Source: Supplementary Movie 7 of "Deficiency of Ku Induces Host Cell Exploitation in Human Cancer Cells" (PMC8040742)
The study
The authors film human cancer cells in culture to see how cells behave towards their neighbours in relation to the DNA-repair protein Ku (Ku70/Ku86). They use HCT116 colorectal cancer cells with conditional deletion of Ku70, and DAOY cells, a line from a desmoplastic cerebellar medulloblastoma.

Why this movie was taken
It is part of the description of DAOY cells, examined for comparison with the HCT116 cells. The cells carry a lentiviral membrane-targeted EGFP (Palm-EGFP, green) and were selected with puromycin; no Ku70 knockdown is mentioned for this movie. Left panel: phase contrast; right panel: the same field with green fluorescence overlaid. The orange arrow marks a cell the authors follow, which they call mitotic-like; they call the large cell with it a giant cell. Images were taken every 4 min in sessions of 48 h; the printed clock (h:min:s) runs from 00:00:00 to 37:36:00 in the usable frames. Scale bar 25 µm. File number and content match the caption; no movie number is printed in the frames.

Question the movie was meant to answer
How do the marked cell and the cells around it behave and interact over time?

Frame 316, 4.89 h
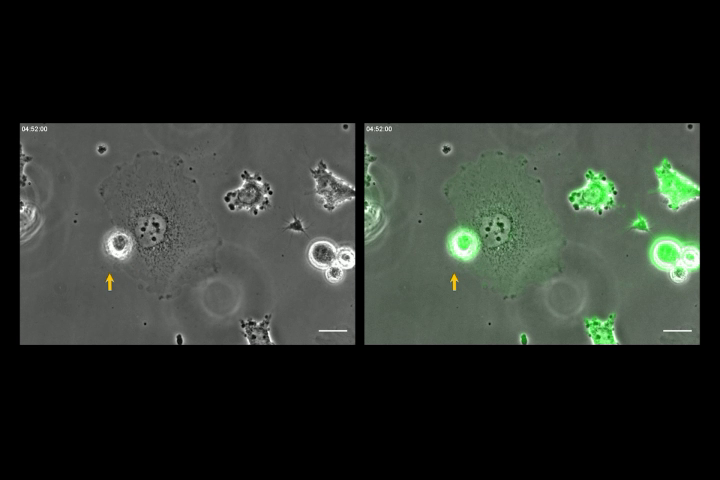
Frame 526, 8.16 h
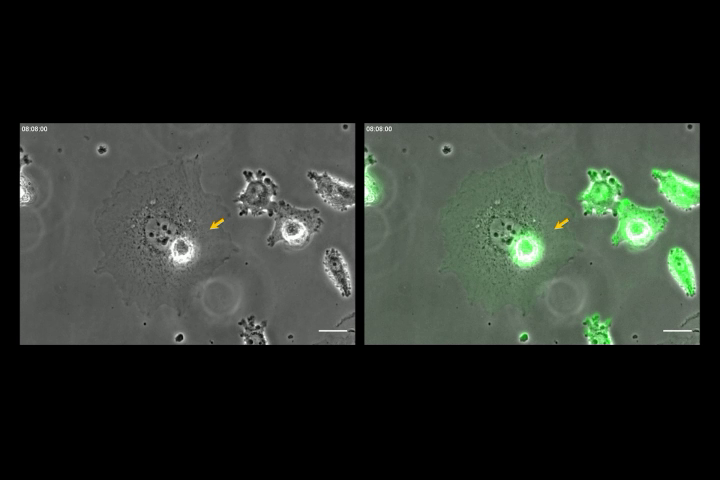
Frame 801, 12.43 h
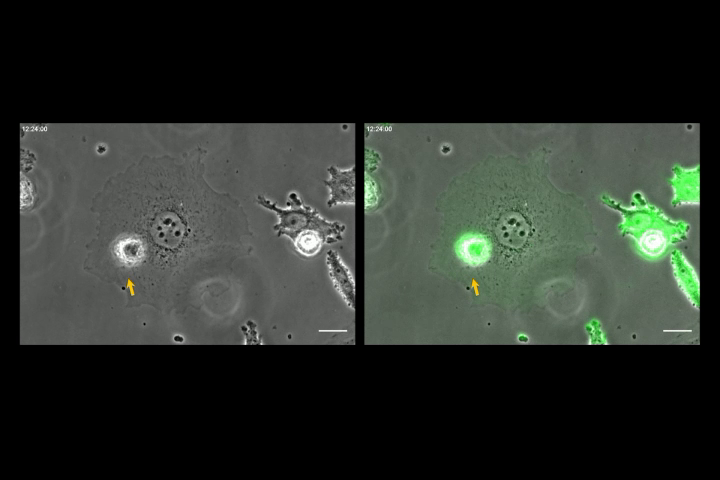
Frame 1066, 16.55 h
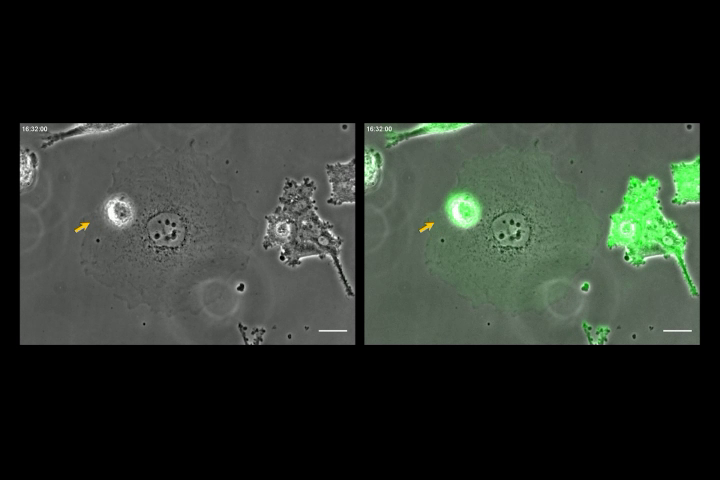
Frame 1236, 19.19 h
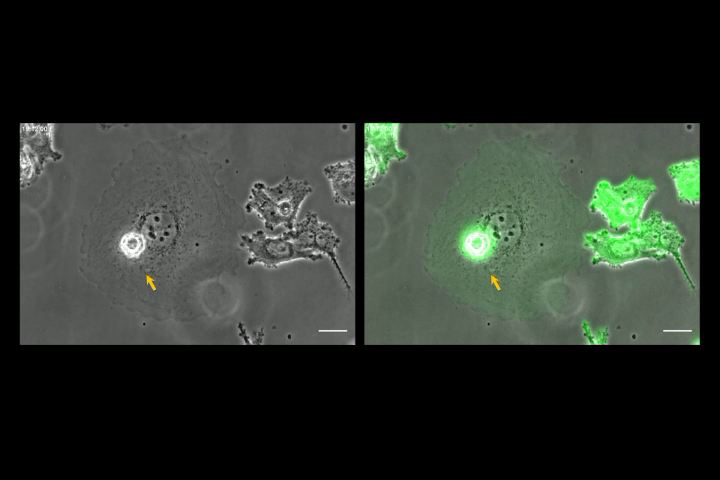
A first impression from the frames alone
A rounded cell orbits another cell's nucleus in one direction for about 18 h. Seen: from about 3.2 to 21.4 h the Palm-EGFP-rich body goes round the giant cell's nucleus more than five times, always clockwise in this view. It is near the same flank at 12.4, 16.1 and 19.2 h, so later laps take roughly 3-4 h. It keeps a round to oval shape and shows no lamella. Known: cells can show circular migration, and actin flow can be chiral in spread cells. Inference: the giant cell may act as a circular track or conveyor with a fixed handedness, carrying a weakly adherent rider or an enclosed cell. Nothing in the background predicts one-way orbiting.

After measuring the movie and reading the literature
Circling cell and host nucleus turned clockwise together
In one pair of cancer cells, a round cell circled the nucleus of a giant neighbour about six times, always clockwise, and for most of that time the giant cell's nucleus and the granules around it also turned clockwise, but more slowly; which of them drives the other, if either does, is not known.

What cannot be claimed comes first. This is one rider on one host. Nothing in the movie tests cause, no riderless giant cell was measured, and 0 of 4 other movies showed a repeated one-way orbit by eye. In two of them a rounded or inner cell went part of the way counterclockwise, so a fixed handedness is not supported.

The first reader's observation holds. Tracking gives 5.36 clockwise turns from 3.2 to 21.45 h, with no reversal after light smoothing, and six turns by 23.77 h. The one ambiguous passage, over the nucleus at 10.4 h, is clockwise by eye. The paper reports the circling and counts six turns; its supplementary stills show no track. It also shows this rider at 3.0-3.5 h as a cell failing to separate its daughters, just as the orbit begins. What the passages read do not state is that the motion is one-way.

The host's nucleus turns clockwise too, at about 35 deg/h against 97 for the rider. After 3.2 h, 67 of 85 image pairs are clockwise and 3 counterclockwise, and the method recovers an imposed rotation. From 3.3 to 21.4 h granules circulate the same way, fastest at the nuclear edge and not at all beyond 60 px. The flow is no stronger near the rider.

Several measurements speak against a tight link. Host rotation did not clearly start with the orbit: hourly it was -49, 10 and 37 deg/h in the first three hours, when the rider covered part of the nucleus. Rider and nuclear speeds correlate only weakly (0.35, p=0.064). After 21.4 h, with the rider far away, nuclear rotation nearly vanished while the rider kept circling. And granules move 7-8 times slower than the rider at similar radius, so bulk cytoplasm is not a conveyor.

The nearest known case is the isolated Caco-2 cell, whose nucleus and cytoplasm rotate clockwise at about 50 deg/h and carry dorsal beads round. A similar vortex that biases a self-moving rider is possible (about 40%). A persistent crawler with a chance direction is equally likely (about 40%). Being inside the host and moved by its motors is less likely, but on or in is undecided, as the authors say. New here are only the one-way direction, the lap times and the slower turning of the host core. Nuclear rotation in giant cells with and without riders, inert beads, and myosin inhibition would decide.

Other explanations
(1) The rider crawls persistently round the nuclear bulge in a direction set by chance; host rotation is dragged along or unrelated. For: rider faster; late circling with almost no nuclear rotation; weak frame-to-frame correlation 0.33. Against: no stronger flow near the rider. About 40%. (2) The rider is inside the host and is moved by host motors. For: it was displaced about 150 um in one image interval when the host collapsed (identity across that jump follows the authors' arrow), though strong surface adhesion would do the same; the authors cannot separate docked from immersed. Against: no clear vacuole or crescent nucleus. About 15%. (3) Carriage by bulk cytoplasm: contradicted by the speeds, <5%. (4) Artefact: drift, halo, mask or splice are rejected for the orbit and unlikely for host rotation at 3.2-21.4 h; host rotation at 0-3.2 h is uncertain because the rider covers the nucleus. (5) Fixed handedness of riders: untestable at N = 1, and two partial counterclockwise paths speak against it.

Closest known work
PMC8040742 (source; passages and supplement opened): same event, six turns reported; left as new are one-way direction, lap times and slower clockwise turning of the host core. PMC12387757 (opened, passages read; nearest known outside the source): isolated Caco-2 nuclei rotate clockwise seen dorsally, about 50 deg/h, with cytoplasm in the same sense and dorsal beads rotating; driver concentric dorsal actomyosin. Same: sense (if our view is dorsal), order of speed, core circulation. Differs: cell line, no second cell, and cause tested there but not here. It also notes counterclockwise rotation in HFF fibroblasts. Not opened, search text only: PMC6432717 (chiral actin swirling in fibroblasts), PMC10942803 (myoblast chirality), PMC7563411 (entosis review).

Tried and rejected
My first draft said host rotation started with the orbit; hourly analysis, 8 of 11 clockwise early pairs and weak early granule motion do not support that, so I withdraw it. Coupling by hourly speed: r=0.35, p=0.064, no clear lag. Winding miscount at 10.4 h: rejected by eye. Long-base polar matching of the nucleus: failed, low correlation; replaced by short-gap masked fits. Halo or mask bias: rejected for 3.2-21.4 h. Local stirring: no dependence on rider angle or distance. Bulk conveyor: too slow. Riderless giant cell in Movie 9: looked at only, no obvious full turns, not measured. Second rounded cell in the main movie: no visible repeated orbit.

